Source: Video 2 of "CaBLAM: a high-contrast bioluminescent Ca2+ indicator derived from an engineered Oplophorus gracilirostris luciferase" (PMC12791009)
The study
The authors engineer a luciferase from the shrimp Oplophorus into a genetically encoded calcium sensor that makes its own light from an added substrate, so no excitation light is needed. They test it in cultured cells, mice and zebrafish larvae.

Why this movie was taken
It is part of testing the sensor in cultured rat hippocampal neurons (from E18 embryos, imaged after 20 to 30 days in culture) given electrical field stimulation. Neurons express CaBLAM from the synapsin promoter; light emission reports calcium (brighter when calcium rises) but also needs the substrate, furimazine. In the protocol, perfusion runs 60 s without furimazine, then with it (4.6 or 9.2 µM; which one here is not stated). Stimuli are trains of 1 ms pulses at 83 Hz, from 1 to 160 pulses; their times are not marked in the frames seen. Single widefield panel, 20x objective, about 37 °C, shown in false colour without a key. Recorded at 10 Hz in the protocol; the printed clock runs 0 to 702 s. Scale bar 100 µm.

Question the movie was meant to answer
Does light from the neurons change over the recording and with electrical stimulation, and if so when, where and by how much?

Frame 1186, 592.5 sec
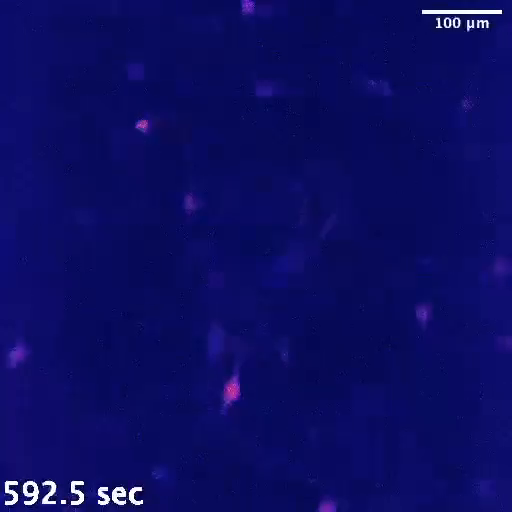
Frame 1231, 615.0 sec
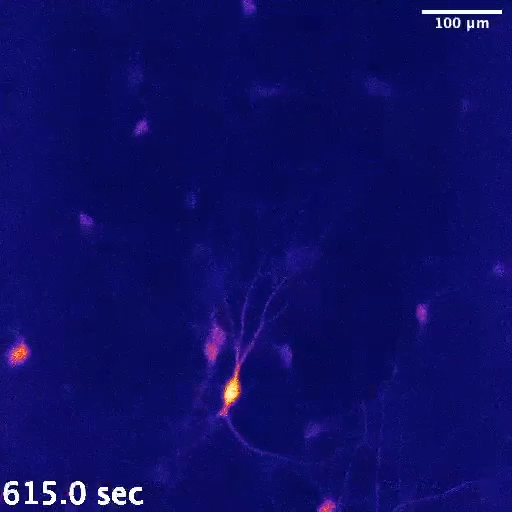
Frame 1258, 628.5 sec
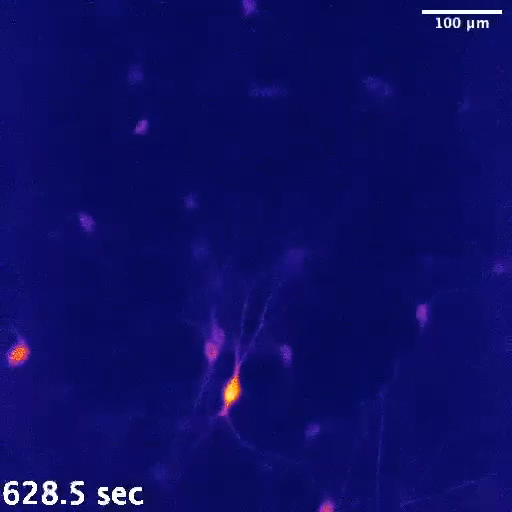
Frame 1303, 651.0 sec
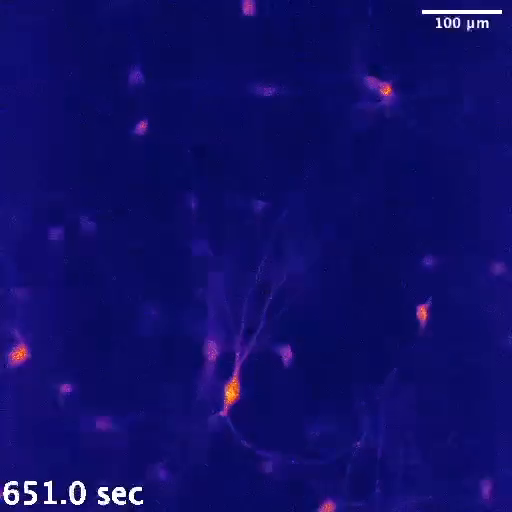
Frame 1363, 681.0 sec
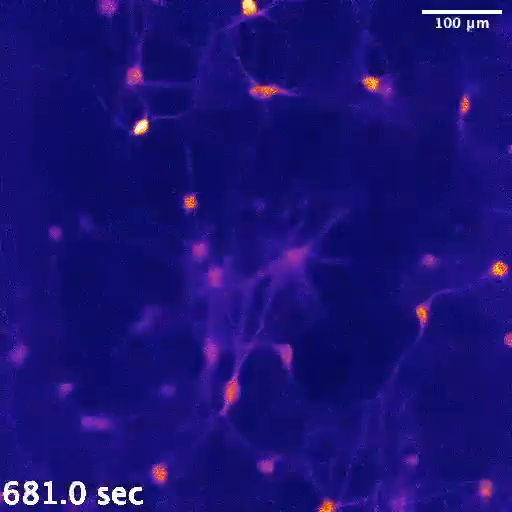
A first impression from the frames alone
The soma ends at its original glow while the same neuron's processes stay brighter than before the sixth train. Seen: at 582 s the soma glows and the fork is barely traceable. At 702 s the soma is about as bright or dimmer, yet the fork and probable axon are clearly drawn. The ratio of neurite to soma light has therefore risen within one cell. Established: thin processes exchange substrate quickly and have little volume, whereas the soma holds most of the sensor. Inference: either calcium stays high in neurites after the soma clears, or the soma has lost luciferase output through substrate depletion or enzyme inactivation and its calcium is still high too. The second reading would make bioluminescent calcium traces depend on compartment after heavy use.

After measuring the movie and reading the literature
Neuron's branches stay lit after body settles
After repeated strong electrical stimulation, the cell body of one cultured neuron fell back to its resting glow while light along its own thin branches stayed several times above rest, but the movie cannot say whether calcium or light production differed between the two.

The decisive test is missing: without a second calcium signal or an ionomycin endpoint, this movie cannot separate calcium from light production. What follows concerns one neuron.

The spindle-shaped neuron glows steadily from about 200 to 592 s, responds briefly to the trains at 513 and 553.5 s, and enters a long bright plateau after the train at 594 s. Trains follow at 634.5 and 675 s. From 690 s its soma sits at 94.3, against 94.0 at 570-592 s.

Its branches do not return. Above their flanks, two dendrites rise from 1.0 to 7.0 and from 2.2 to 10.0, the probable axon from 1.3 to 7.0, and the trunk 1.6-fold. After six earlier trains, at the same delay, the right dendrite read only 1.3-2.6.

Is this the neuron's own light? Fitting the end image by the cell's own plateau pattern and the network's pattern gives the right dendrite an own share of 0.91 of its plateau excess, with a network share of 0.05. The soma keeps 0.003. The left dendrite (0.75 and 0.18) is mostly its own. The axon (0.68 and 0.49) is mixed and should not be relied on.

The wider field is also bright: 17 of 22 somata stay above 1.5 times their earlier level, and 3 are at or near rest, this one among them. Of five cells with a long plateau, two returned. Most somata are fading at the end (13 of 22; one rises), so ongoing network drive is a weak explanation for steady branch light. Neurites by a second neuron are not clearly raised.

I favour a real calcium difference between soma and branches, at about even odds (inference). Loss of light output in the soma is less likely. Four of the six cells that had emitted most extra light ignored the last train, and response fell with cumulative light (rho=-0.62). But the link drops to -0.26 once the level before the train is held constant, and two of those four stay well above rest. HeLa cells repeat peaks undiminished after one substrate dose, which is indirect evidence.

The paper shows this field in Fig. 2a but plots three other somata, and its traces appear to end before the last two trains. I found no soma-versus-neurite comparison in the passages read or figures viewed. The nearest opened paper reports lasting calcium in dendritic beads after seizure-like drive. What remains new is a single case in compressed video, hence modest interest.

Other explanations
1. Soma lost light output by substrate limits, product inhibition or inactivation (about 20%). For: 4 of the 6 cells with most extra light since 594 s, including this one, gave no response to the 675 s train; rho=-0.62 across 22 cells. The paper suspects rate-limiting substrate diffusion across the membrane in HeLa cells. Against: with pre-train level held constant the rank correlation falls to -0.26, so it is largely explained by cells starting high; 2 of those 4 stay 2.9-3.6 times above baseline; the 5th and 8th brightest cells respond at 0.76 and 1.10, the 7th at 1.08; the loss would have to halt at the resting level; substrate is perfused. Supplementary Fig. 6d shows HeLa peaks near 30-35 ΔL/L repeated without decline over about 450 s after one dose; HeLa cells are not neurons, so this is indirect.
2. Neighbours' light (about 20% as the main cause; some part is certain for the axon). For: field-wide elevation, new crossing fibres near (250,290) and y=345, network coefficient 0.49 in the axon, weak axon pattern match. Against: right dendrite network coefficient 0.05, flat sham lines.
3. Codec, colour scale or saturation (about 5%). Against: mid-scale soma in both windows, detail persists through refreshed frames at 697.5-699 s, unsubtracted light rises too.
The rest (about 5%) is left for causes not considered, such as injury.

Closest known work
Nearest opened: PMC12502544 (passages): after seizure-like drive, dendritic beads keep persistently high calcium. Same: lasting dendritic calcium after excess drive. Differs: slices and in vivo, beading, GCaMP6s, tens of minutes. What is left as new here is only that one cultured neuron's soma returned to rest while its branches stayed bright, seen with a bioluminescent sensor.
PMC9795003 (passages): Fura-2 in cultured hippocampal neurons with field stimulation; dendritic responses faster and smaller than somatic. The passages read do not report dendrites outlasting the soma.
PMC4547083 (passages): dendrites of primary cortical neurons lose more ATP than somata in bursts; no cytosolic calcium recovery comparison in the passages read.
PMC12791009 (source, opened): same field, no compartment comparison.
PMC3429100 (listing only): calcium dyes in glutamate-flooded dendrites.
Ten searches returned no title or opening on compartment-dependent light loss in a bioluminescent calcium sensor. Older dye work on lasting dendritic calcium is known to me but not verified here.

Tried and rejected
Standard colour tables fitted poorly, so luma was used. Soma background hiding a fall: only 1-2 units. Stale codec detail: rejected. Axon ridge collapse at 676.5 s: flanks rise and frames are blocky, not read as biology. Output loss from cumulative light: rho=-0.62 falls to -0.26 once pre-train level is held constant. Cumulative light against end level: rho=-0.34, p=0.12. A late second rise of the network: 1 of 22 cells only, so dropped. Train-triggered soma fall as a general effect: below pre-train level in 2 of 22 cells after 634.5 s and 4 of 22 after 675 s, so confined to those cells. ROI 3 neurites as a second case: too weak.

